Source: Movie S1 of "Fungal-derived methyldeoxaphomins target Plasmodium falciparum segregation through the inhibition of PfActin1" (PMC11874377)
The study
The authors isolate a family of related compounds from a soil fungus, test them on malaria parasites, and examine how the most potent one, NPDG-F, acts. Blood-stage work uses Plasmodium falciparum; liver-stage work uses human HepG2 cells infected with Plasmodium berghei sporozoites expressing luciferase.

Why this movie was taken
It belongs to the liver-stage part, as live imaging of merosomes at 72 h post infection. The caption links it to one numbered example in a figure, apparently an NPDG-F-treated one; the dose for live imaging is not given in the main text (a related fixed-cell experiment used 1.1 µM). The first frame shows a fluorescence signal and the last a transmitted-light-type image, both displayed in cyan; the fluorescent marker is not stated in the text available. Whether the 40 frames are time points, focal planes or successive channels is not stated, so a change between frames may not be a change over time. Frame interval is unknown. The caption gives a 5 µm scale bar, but none is visible in the two frames checked.

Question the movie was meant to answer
How is the parasite material organised inside a late liver-stage merosome after exposure to the compound, and are individual merozoites formed?

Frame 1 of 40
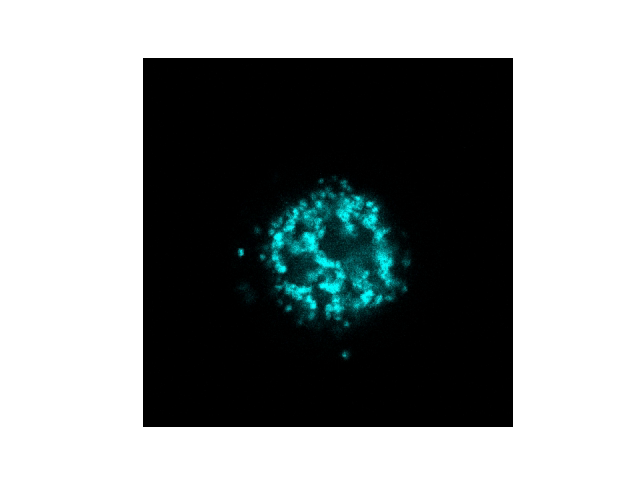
A merosome is a sac of host hepatocyte membrane packed with liver-stage merozoites, the form of the parasite that infects red blood cells. In untreated *P. berghei*, one sporozoite grows into a schizont with thousands of nuclei; its plasma membrane then folds inward and divides the cytoplasm, giving each daughter a nucleus, apicoplast and mitochondrion. The vacuole membrane breaks down, merozoites mix into the host cytoplasm, and merosomes bud or detach. This movie asks whether that final division succeeds in a merosome apparently exposed to NPDG-F.

Here the parasite material is already subdivided, or at least its labelled component is: many small, similar-sized puncta fill a rounded body, each about a twentieth of its width. That ratio would suit merozoites or their nuclei, but the marker is unstated, so puncta alone do not prove that membranes separate them. They are resolved singly near the rim, while deeper in they merge into clumps and curved strands around several label-poor spaces. Those spaces could be vacuoles, remnant host or parasite cytoplasm, or an unlabelled host nucleus. Incomplete separation could explain the clumps, but so could tightly packed merozoites blurred together. A few puncta lie outside the main body, possibly released parasites or debris.

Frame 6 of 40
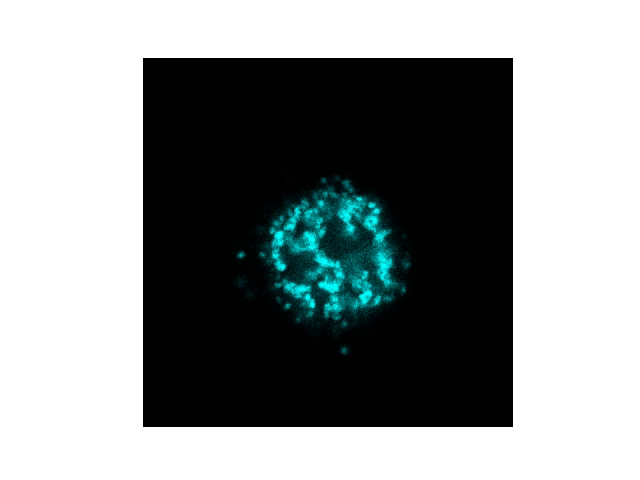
The parasite material inside the merosome behaves as one stiff body over these frames. The clumps, curved strands and label-poor spaces keep their shapes and neighbours. The puncta along the rim shift slightly, but together: the whole mass turns back and forth by about two degrees, as a rigid ball would if the sac rocked. By contrast, the isolated puncta outside the body wander independently and change brightness. The one beyond the lower edge is sharp at first, creeps nearly its own diameter toward the mass, fades, then partly recovers, as a loose particle would if it drifted through the focal plane. That reversal, beside an interior that changes only by turning, favours a time series over a stack of focal planes, though it does not settle the matter.

If these are time points, the interior is held more firmly than the outlying particles. Shared, undivided cytoplasm or persisting membrane connections could do this, but so could tight packing of complete merozoites, an intact enclosing membrane or a viscous host cytoplasm. With the interval unknown, there may also have been too little time for mixing. No punctum visibly separates from a clump, so merozoite formation remains unresolved.

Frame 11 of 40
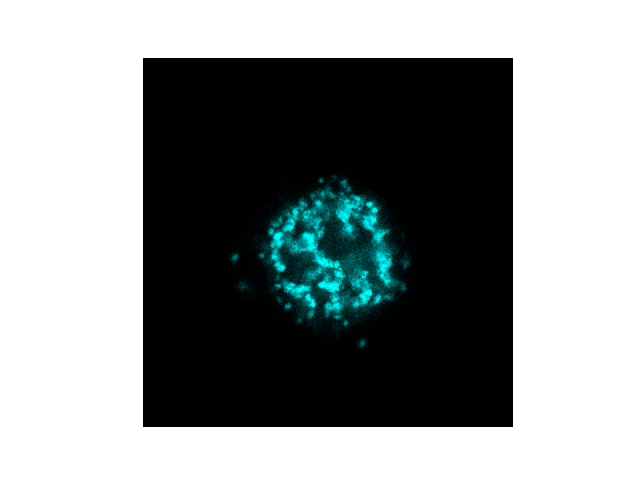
The merosome's interior still does not mix: each clump, strand and label-poor space keeps its shape and neighbours, apart from a slight turning back of the whole mass, while particles outside it move freely. The punctum beyond the lower edge holds its place for one frame, sharpening, then moves along the rim and somewhat toward the mass, covering about three of its own diameters in four frames and dimming on the way. The one on the opposite flank edges outward, brightens for a couple of frames and dims again. Their different paths beside a fixed body rule out simple stage drift and strengthen the case for a time series, since successive focal planes should not shift isolated particles sideways like this.

Diffusion or weak local flow probably carries them, in thin host cytoplasm or in the medium, since the host membrane is not visible here. Nothing shows active motility, and they could be merozoites, parasite fragments or debris.

These particles also partly answer the worry about too little time: objects of similar apparent size can move several diameters here, yet those inside do not. In other work, merozoites spread and move rapidly through the host cell once the vacuole membrane breaks down (PMC3164640). Incomplete separation would fit this stillness, but so would crowding among complete merozoites.

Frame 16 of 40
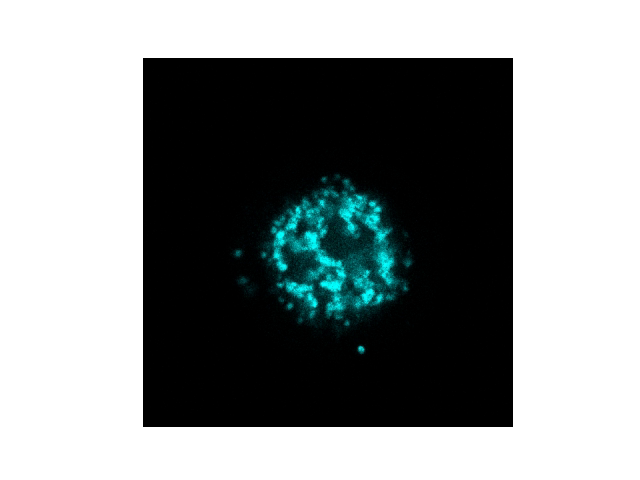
The parasite material keeps its arrangement: clumps, strands and label-poor spaces hold the same relative positions, and no punctum leaves or joins a clump. With the layout unchanged over fifteen frame steps, a focal series looks less likely still.

The loose particle beyond the lower rim moves about one diameter farther out, mostly early in the interval, then slows and becomes sharp and bright. The outlier on the flank brightens for a single frame and dims again, consistent with bobbing through focus. In focus, the lower particle is about the size of the rim puncta but slightly elongated, and its long axis changes direction between frames. A labelled unit of that size can therefore exist apart from the mass. It could be a separated merozoite, but a fragment shed from an incompletely divided parasite would look similar.

The host membrane is not visible in this signal, so these particles may lie inside the merosome, in host cytoplasm thinner than the packed interior, or outside it. Either way, their mobility is only a weak test of whether the inner units are joined.

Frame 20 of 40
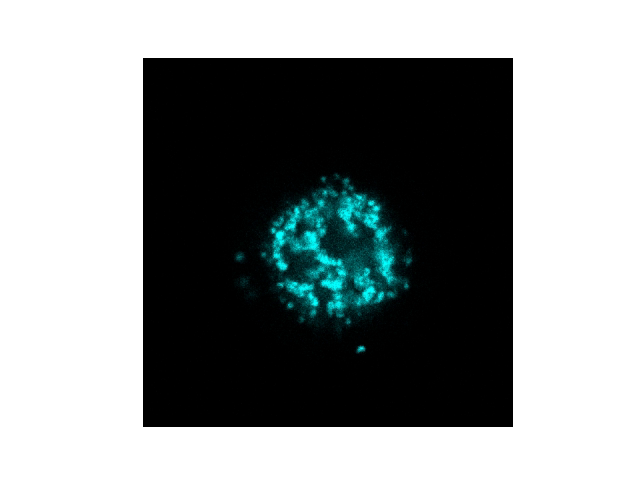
The loose particle beyond the lower rim now turns almost in place, while the packed parasite material keeps its arrangement. Its outline goes from nearly round to elongated along one axis, then lies roughly crosswise and finally oblique, with little net travel. An uneven body tumbling by Brownian motion would do this, though movement during the scan could also distort its outline.

It could be a merozoite carrying an elongated labelled organelle, two units still joined, or a fragment; the unstated marker prevents a choice. Tumbling does suggest that it is not rigidly tethered to the mass. The flank outlier brightens briefly, shifts slightly and dims, again like a free particle moving through focus.

Inside, the strands neither break up nor exchange puncta. Apart from a turn of a degree or so that the whole mass makes together, its rim puncta stay within a fraction of their own width. The parasite material therefore remains confined, but this still cannot distinguish joined units from crowded, complete merozoites.

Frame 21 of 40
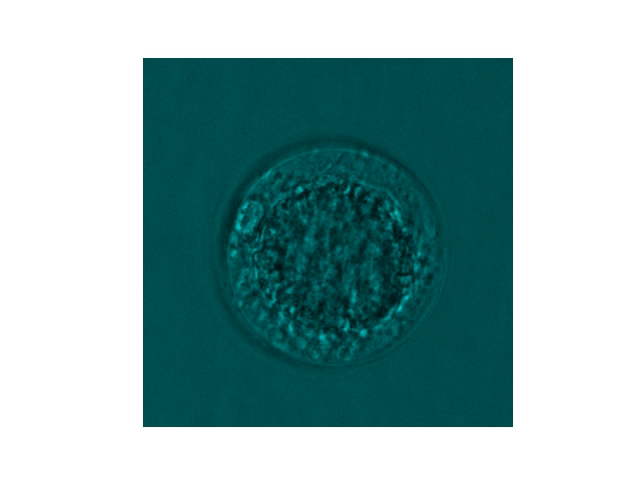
The imaging channel switches here, so nothing between these two frames is a biological change, but the host compartment becomes visible. A smooth, round outer membrane encloses a rim of granular cytoplasm around a denser, coarsely textured body. That body matches the labelled mass, so the parasite material occupies the centre, about 70% of the sac's width, rather than spreading through the whole sac. Its fairly sharp edge, with line-like contours in places, could be a persisting vacuole or parasite membrane, or simply the border of a cohesive mass.

A small ring-like body in the lower cytoplasm lies where the loose labelled particle was in frame 1, not where it was in frame 20. This view therefore probably starts again from the first time point, and the particle lies inside the outer membrane, in host cytoplasm. It may be an escaped merozoite, a parasite fragment or a labelled host structure. The flank outlier also projects inside the membrane. A larger oval body in the rim has no obvious labelled counterpart. It could be a vacuole or a shrunken host nucleus; a nucleus would make this a whole detached host cell, since merosomes lack one (PMC5388802).

In other work, merozoites disperse through host cytoplasm after vacuole rupture (PMC3164640). The central confinement here fits failed or incomplete release, but individual merozoites cannot be outlined in this dense texture.

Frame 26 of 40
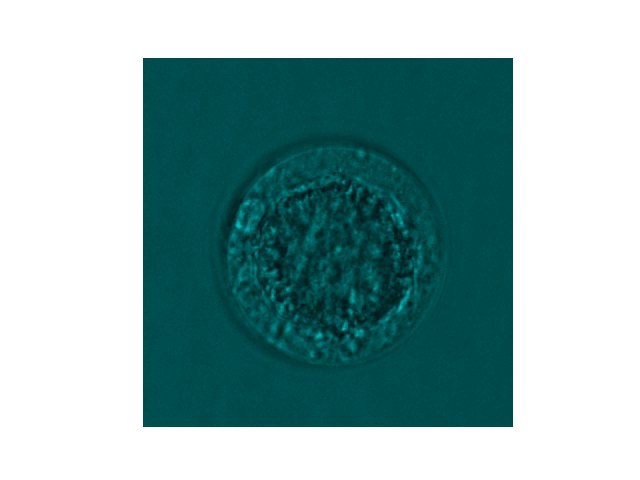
The host cytoplasm around the parasite stays fluid while the parasite body holds together. Granules in the rim shift and change contrast from frame to frame, most along the lower edge and flanks. The small ring-like body in the lower rim wanders slightly and changes from a ring to a dark-centred spot and back toward a faint ring. It stays where the loose labelled particle sat in the first six frames, so label and body are probably the same object. Much of the mass's slight movement is a two-degree turn shared by the host rim, so the sac rocks as a unit; on top of that, the granules jostle without a clear shared direction, and Brownian motion is probably enough to explain them.

The oval body stays lodged between the outer membrane and the parasite mass and turns with them.

Within the mass, a bright streak and the line-like contour along its upper flank persist, and nothing streams or crosses the border. Some flicker in the fine texture may come from mobile host granules above or below, because transmitted light blends depths. A cohesive, undivided parasite or an intact enclosing membrane would fit; packed complete merozoites remain possible, since no individual outlines appear.

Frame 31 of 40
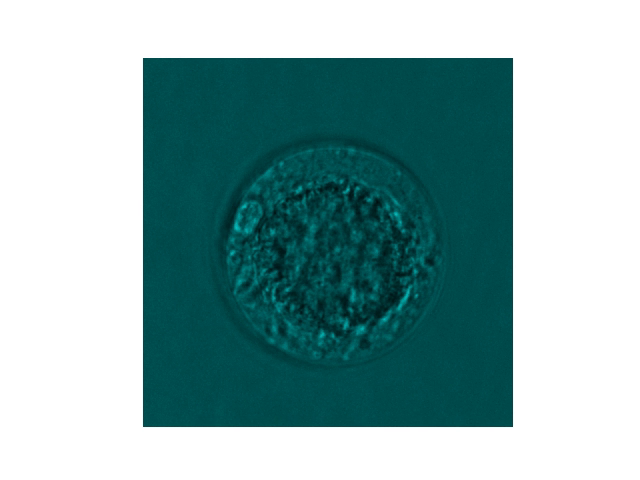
The host cytoplasm keeps churning around a parasite mass that neither expands nor sheds material. Along the lower rim, the small ring-like body leaves its place and travels about one and a half of its own diameters sideways along the rim and inward, ending as a dark spot closer to the mass. Its path follows the loose labelled particle's path in frames 6–11, including the onset of movement one frame step after the start. The labelled particle is therefore a distinct, roughly round body free in host cytoplasm, and the label fills only part of it. That would suit a merozoite with one labelled compartment, but also a parasite fragment or a labelled vesicle. Dark granules come and go in the cytoplasm on one flank, then one settles there as a strong dark spot; they carry no visible label.

The mass keeps its width, uneven border, the bright segment on its lower flank, the contour along its upper flank and the internal streak, and turns back slightly together with the oval body. The oval body shows no movement of its own, so it is held in its niche. The lasting contour could be a bounding membrane, though optical fringes at a dense edge would look similar.

No merozoite outline emerges and nothing crosses the border, so confinement is better supported than failed division.

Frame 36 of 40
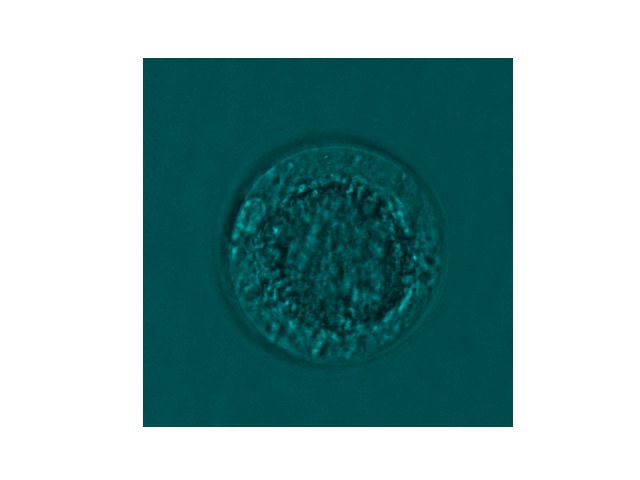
The merosome stays in the same state: host cytoplasm jostles around a parasite mass that keeps its size, place and border. In the lower rim, the dark body moves back outward by about half its width and pales to a faint ring or crescent, then stays there. The labelled particle at this place brightens and sharpens over frames 12–16, so the body has neither burst nor left. It has probably moved into focus, where a nearly transparent object loses contrast. Its label lies within the ring and turns, so a compact labelled part sits inside a larger rounded body.

The oval body keeps its outline and niche. A dark granule on the opposite flank lingers near the outer membrane, and a bright granule strengthens at the edge of the mass next to the oval body; it could lie on, above or below the parasite.

The mass's edge is finely scalloped, with short dark and bright elements along it, and the bright segment on its lower flank persists. The scalloping could come from merozoite-sized units or from folds in an incompletely divided parasite. A faint oblique band inside the mass persists as before, which suggests fixed internal structure. No unit detaches or disperses, so confinement holds while the completeness of division stays unresolved.

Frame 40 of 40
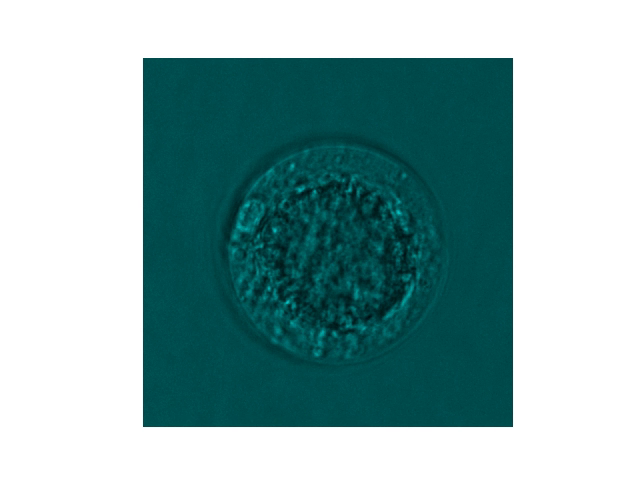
The merosome ends with its parasite mass still confined while the host cytoplasm keeps jostling around it. The dark granule on the flank opposite the oval body weakens after one frame and is gone from view within two, so it was mobile too, probably leaving focus. The lower loose body is now only a faint outline where the labelled particle tumbles in frames 16–20, so it remains present. The oval body keeps its niche and outline, turning only as much as the sac does.

Fine line-like contours persist where the mass faces the oval body and along its upper flank, as does the bright segment on the lower flank. Lasting contours keep a bounding membrane possible, though optical fringes at a dense edge would look similar. In mutants whose vacuole membrane fails to rupture, complete merozoites can stay clustered even in detached host cells (PMC4364735), so a confined mass need not be an undivided one.

Across both channels, the parasite material is subdivided into small labelled units but held as one cohesive mass, with no merozoites seen dispersing. That fits NPDG-F blocking final division or release, but without a membrane marker or an untreated merosome here, the movie cannot separate these from packed, complete merozoites.

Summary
A merosome is a host-membrane sac that normally delivers loose merozoites to the blood. Here the parasite's labelled component is divided into many small units held in one mass. In frames 1–20, its clumps, strands and label-poor spaces keep their arrangement: once drift and a shared rocking of about one degree either way are allowed for, the mass in every frame is almost identical to frame 1. A few outlying particles drift, tumble and move through focus. Frames 21–40 show, in transmitted light, an intact outer membrane and mobile granular cytoplasm around the mass, whose size, border contours and internal streak persist. Nothing visibly disperses.

The two halves are two views of the same 20 time points: the sac's drift and rocking match frame by frame, and the loose lower particle follows the same path in both. The frame 20–21 switch returns to the start, so the durations should not be added. Frame interval and real elapsed time are unknown.

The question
Partly answered. Frames 1–20 show labelled parasite material arranged as puncta, clumps and strands around label-poor spaces, most clearly in frames 1 and 11. Frames 21–40 show that this material forms a central mass with host cytoplasm around it, rather than filling the sac with freely mixing merozoites. The paper's companion movie, captioned as weak inhibition of merozoite formation, looks different: many separate labelled puncta fill the space out to the outer membrane and rearrange within a few frames, around a more static inner mass. Against it, this merosome has very few free units, which fits stronger impairment of final division or release. Whether individual merozoites formed inside the mass is not resolved: puncta could be nuclei or other organelles in shared cytoplasm, or tightly packed complete merozoites. With no identified marker, membrane label or untreated merosome, and one sac per movie, the movie cannot establish a division defect or attribute it to the compound.

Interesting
First, the loose labelled particle is a rounded body in the host cytoplasm, with a smaller, tumbling labelled part inside it. I am confident of the match, but not of its identity: it could be an escaped merozoite, a parasite fragment or a labelled host vesicle. Simultaneous imaging with parasite-membrane and DNA markers would decide.

Second, the mass spans roughly 70% of the sac's width, so if both are near-spherical it fills only about a third to two-fifths of its volume. Free merozoites would have room to spread, so something probably holds them. In other work the vacuole membrane ruptures only after division is complete, and before the host cell detaches (PMC3164640), so a rounded sac with a confined mass is unusual. Unfinished division is one explanation. Failed vacuole rupture is another: mutants lacking a vacuole phospholipase have detached cells with merozoites still clustered (PMC4364735). Confinement is fairly certain, its cause is not. Vacuole-membrane markers (such as UIS4 or EXP1), compared with untreated merosomes, and photobleaching of cytosolic GFP would separate the two.

Third, the large label-poor spaces have no obvious smooth-walled vacuole at the matching place in transmitted light, and they glow faintly, well above the host cytoplasm. They may be weakly labelled parasite cytoplasm, possibly left undivided, as in the cytomere stage, when the parasite membrane has folded in around groups of nuclei but not yet around each one. Confidence is low because out-of-focus puncta could supply the glow; electron microscopy or three-dimensional imaging with cytosolic and membrane labels could decide.

